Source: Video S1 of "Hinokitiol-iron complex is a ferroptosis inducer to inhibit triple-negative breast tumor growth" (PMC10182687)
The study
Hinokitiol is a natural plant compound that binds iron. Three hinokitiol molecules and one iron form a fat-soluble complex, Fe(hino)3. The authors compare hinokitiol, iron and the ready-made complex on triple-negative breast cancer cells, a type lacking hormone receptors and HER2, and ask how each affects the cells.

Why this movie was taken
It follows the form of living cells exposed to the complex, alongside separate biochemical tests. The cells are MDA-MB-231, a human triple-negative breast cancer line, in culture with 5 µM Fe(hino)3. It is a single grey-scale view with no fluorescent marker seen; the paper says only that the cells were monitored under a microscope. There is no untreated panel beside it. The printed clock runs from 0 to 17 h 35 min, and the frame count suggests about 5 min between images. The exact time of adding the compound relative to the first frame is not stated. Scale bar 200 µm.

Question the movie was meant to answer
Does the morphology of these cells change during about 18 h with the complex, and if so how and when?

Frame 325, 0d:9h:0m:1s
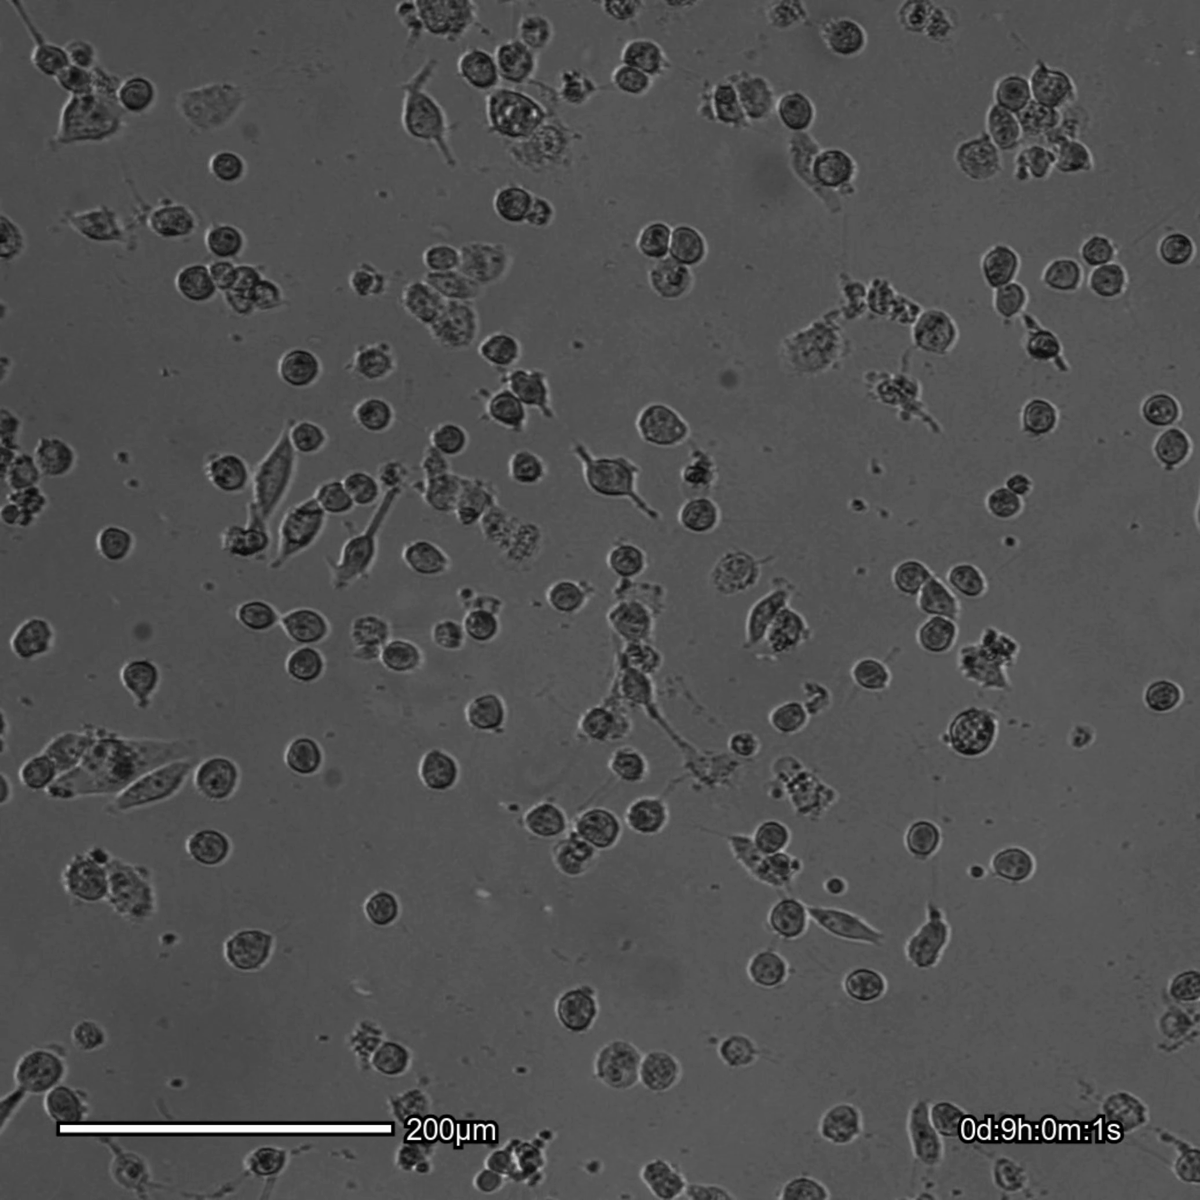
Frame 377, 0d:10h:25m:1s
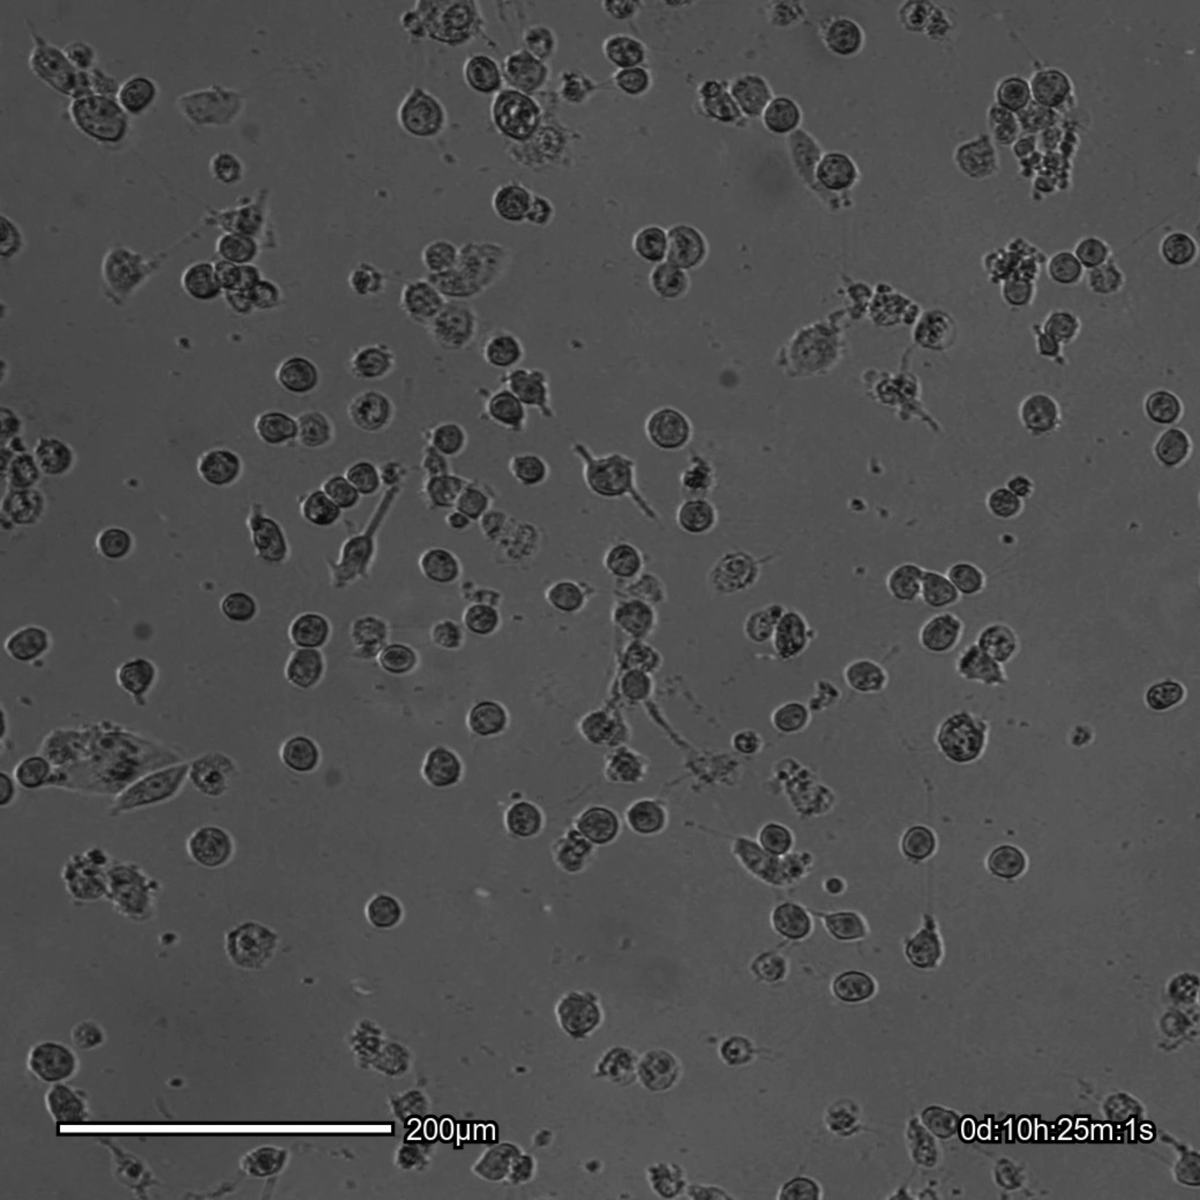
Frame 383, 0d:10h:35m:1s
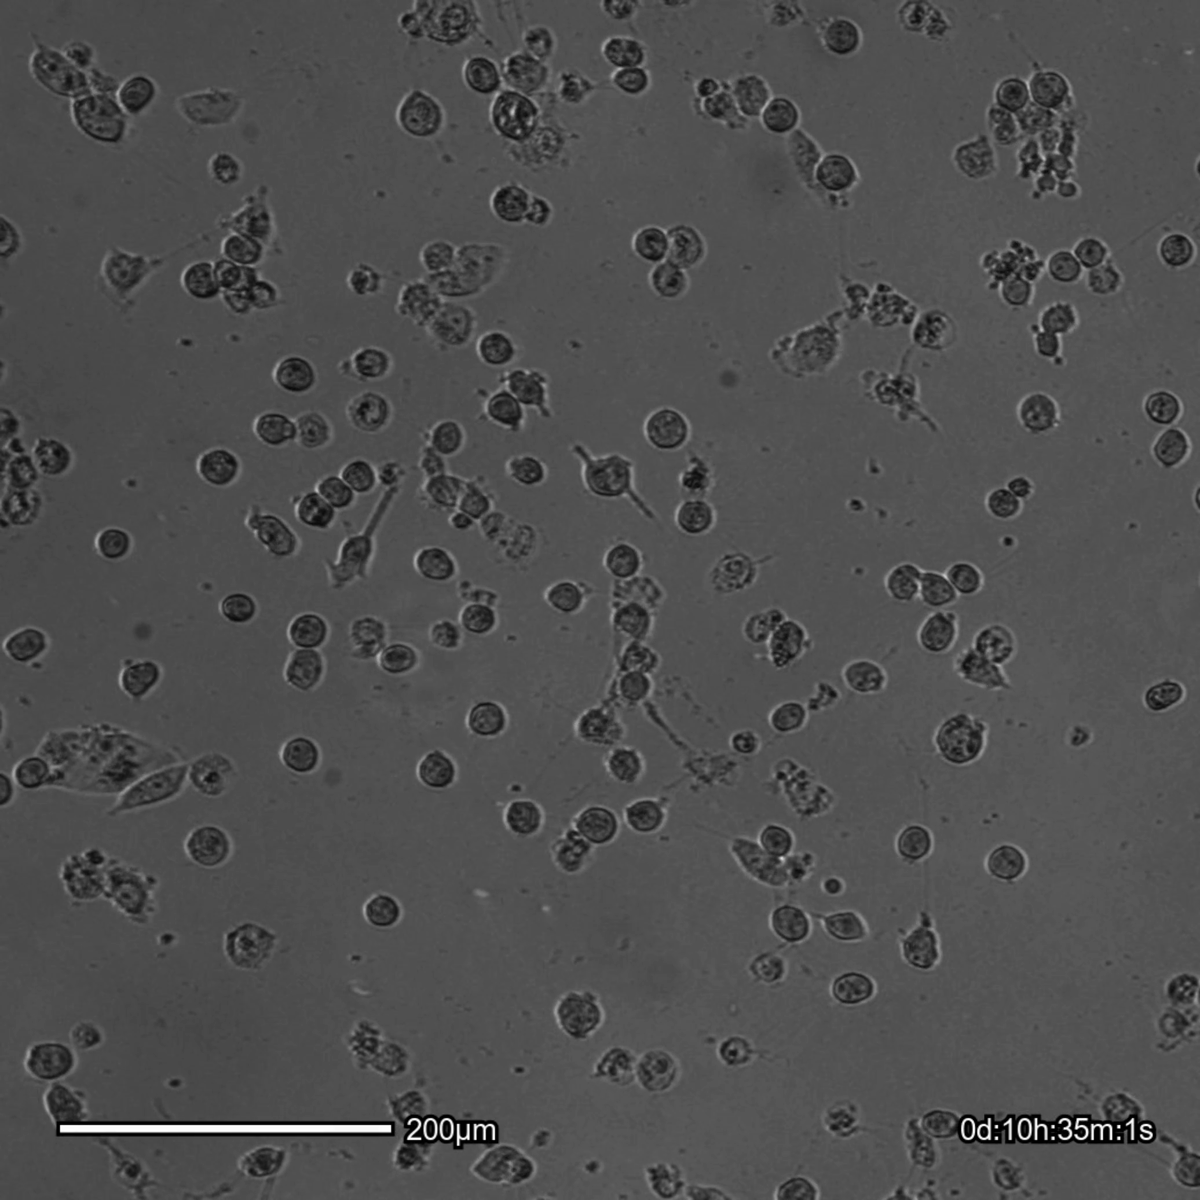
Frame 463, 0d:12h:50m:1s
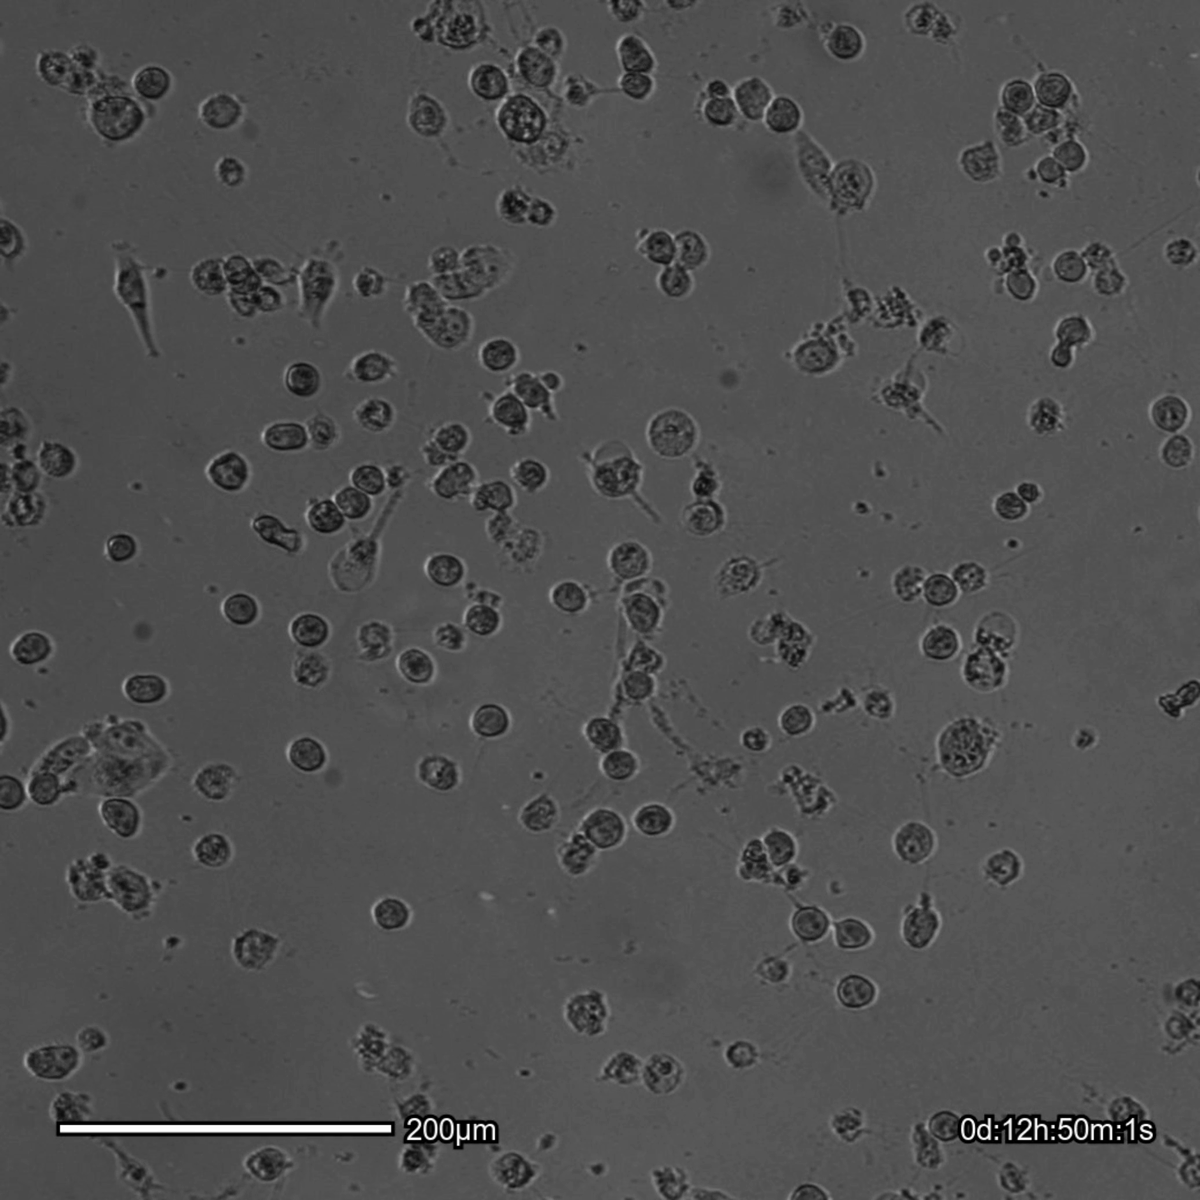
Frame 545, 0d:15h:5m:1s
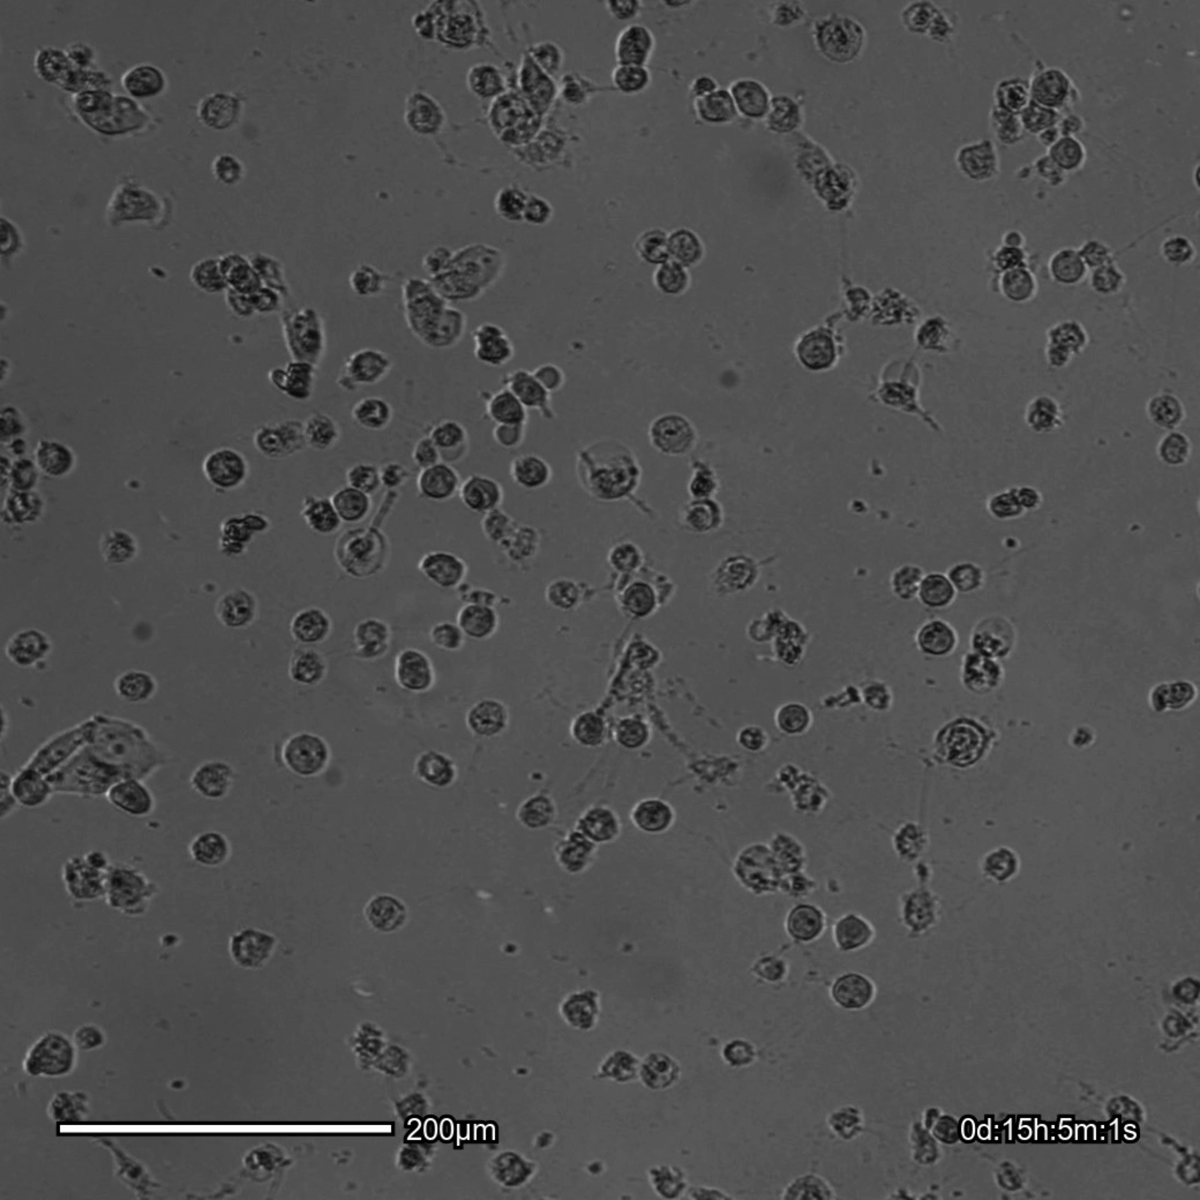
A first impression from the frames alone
Cells that never let go of the dish balloon instead of rounding, so anchor loss is not required for volume failure. Seen: most cells round first and later turn knobbly or pale. The tailed cell and the two-armed cell keep processes for more than 10 h, then inflate a clear bulb or dome from about 11 h while a tail or arm stays in place. The tailed cell ends as a clear sphere around a dense remnant, still joined to its tail; the domes later fade or slacken. Inference: adhesion state may set the form of failure. A stretched, anchored membrane may peel off the cortex as one dome, while a relaxed round cell makes many small blebs or pales. The usual order, rounding then membrane failure, would then be two separable injuries. Only two clear examples, and some rounded cells also lift crescents.

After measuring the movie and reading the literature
Ballooning of dying cells, tailed or rounded
Three of about 13 poisoned breast cancer cells that still had a tail or arms blew a clear membrane balloon, but so did at least five rounded cells in the same field, so visible tails neither guarantee nor are needed for ballooning.

The claim that attachment sets how these cells fail needs a blinded score, an attachment measurement and membrane and actin markers. None is available in this single brightfield movie without a control, and the count that could be made is not robust.

Most of these breast cancer cells draw in over the first hours, round up, and later turn granular, knobbly or pale. The two cells picked by the first reader do balloon. The tailed cell grows a clear bulb from its spread lower foot from about 10.5 h and becomes a sphere around a dense core by about 15 h, with its tail still visible. The tail fades as the bulb grows, without loss of focus, though slow fading began earlier. The two-armed cell lifts a smooth cap from f403-409 with both arms in place.

Other details go against the first reading. The tailed cell did let go at one end: its sphere slid about 6-8 um towards the tail at f511-545. The two-armed cell had largely rounded before it domed, made several small blebs beside the cap, and had its thin arms only from about 7 h.

I listed 13 cells with a visible process at about f325. Three made a clear dome, two are borderline, and eight ended without one. Among an estimated 105 rounded cells, five made clear domes or crescents. Only one of these, at (438,764), is free-standing and process-free throughout; three touch neighbours or debris and one had a short process earlier. A visible process is therefore neither needed nor enough for a dome. A bias remains possible: p is 0.004-0.035 if five process-bearing cells are counted, but 0.08-0.40 with the three clear ones. The counts are unblinded and the denominator is rough.

One result also limits my own counterexamples. Five rounded cells tracked before swelling moved only 1.0-3.7 um in about 1.8 h, so rounded cells may still be attached. Rounding is a shape here, not proof of release. Equally, a tail may be a remnant, not an anchor.

What is seen: in three of 13 process-bearing cells the membrane ballooned while a process was visible. What is untested: that the process held the cell, that membrane peeled from the cortex, and that the death is ferroptotic cell by cell.

The paper uses the video only as evidence of membrane disruption; Figs. 2-4 and the supplement text score nothing by attachment, and the supplement images could not be shown. The nearest paper opened describes a single swelling bleb in ferroptotic fibroblasts, with similar events in breast carcinoma cells. I judge this a new instance of known ballooning.

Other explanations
1. Retained attachment biases cells towards one large dome (about 13%; under 3% as a strict rule). For: 3-5 of 13 against an estimated 5-14 of about 105; with 5 of 13 p is 0.004-0.035. Against: with 3 of 13 p is 0.08-0.40, and with 2 of 13 it is 0.26-0.69. Denominators are rough (135-165 merged detections, some fragments), scoring was unblinded, and 8 of 13 process-bearing cells did not dome.

2. Rounding and membrane failure are two separable injuries (about 20%). For: (740,575) turns granular with its tail kept, and the flat cells near (520,540) turn granular by f325 without rounding first. Against: one injury with variable lag explains this; no dye times membrane failure; the two-armed cell rounded before it domed.

3. A re-spreading lamella or motility bleb of a living cell (about 4%). For: the tailed cell's bulb starts at its spread foot. Against: clear contents, dense core, no retraction for hours, tail fading.

4. Focus or frame artefact (under 2%). Sharpness is flat and growth spans many frames.

Rivals 1 and 2 can both be true, so these do not sum to one with the main reading.

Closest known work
Nearest: PMC8167089 (opened by keyword passages). Ferroptosis in NIH-3T3 shows cell rounding and 'a single swelling bleb' followed by membrane breakdown, with similar events in HT-1080 and Mda-157 breast carcinoma cells; single-cell timing of rounding against dye entry was measured. Same: a single dome in dying cells. Different: inducer, cell line, and no scoring by retained processes in the passages read. What is left as new here: three process-bearing MDA-MB-231 cells that dome with a process still visible.

- PMC10987646 (opened by keyword passages): blebs and larger balloons called characteristic of necrotic death including ferroptosis; swelling precedes NINJ1-driven rupture, after which the balloon shape is lost. Macrophages.
- PMC11116305 (opened by keyword passages): ballooning of HT1080 with another natural ferroptosis inducer.
- PMC5752838 (opened by keyword passages): pyroptotic cells stay tightly attached and flattened with little swelling; lytic failure without detachment is known in another death mode.
- PMC5709380, PMC5532237 (search abstracts only): cortex weakening and cell geometry affect bleb size and site; relevant to the peeling idea, not tested here.
- PMC11639682 (opened by keyword passages): ferroptotic waves; nothing on attachment in the passages read.

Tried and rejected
- Local-contrast segmentation for area curves: failed on halos and touching cells; replaced by kymographs.
- Shuffled gallery of 198 detections: debris, duplicates and drift, and visible processes meant it was not blind; used only for approximate counts.
- Fisher tests over several plausible counts: not robust.
- Tracking to ask whether rounded cells were loose: they barely moved, which goes against treating them as released; the tracker rounds to whole pixels, two of eight reference specks mistracked, and many zero values mean only 'below its resolution'.
- f379 jump as the cause of the bulb: rejected.

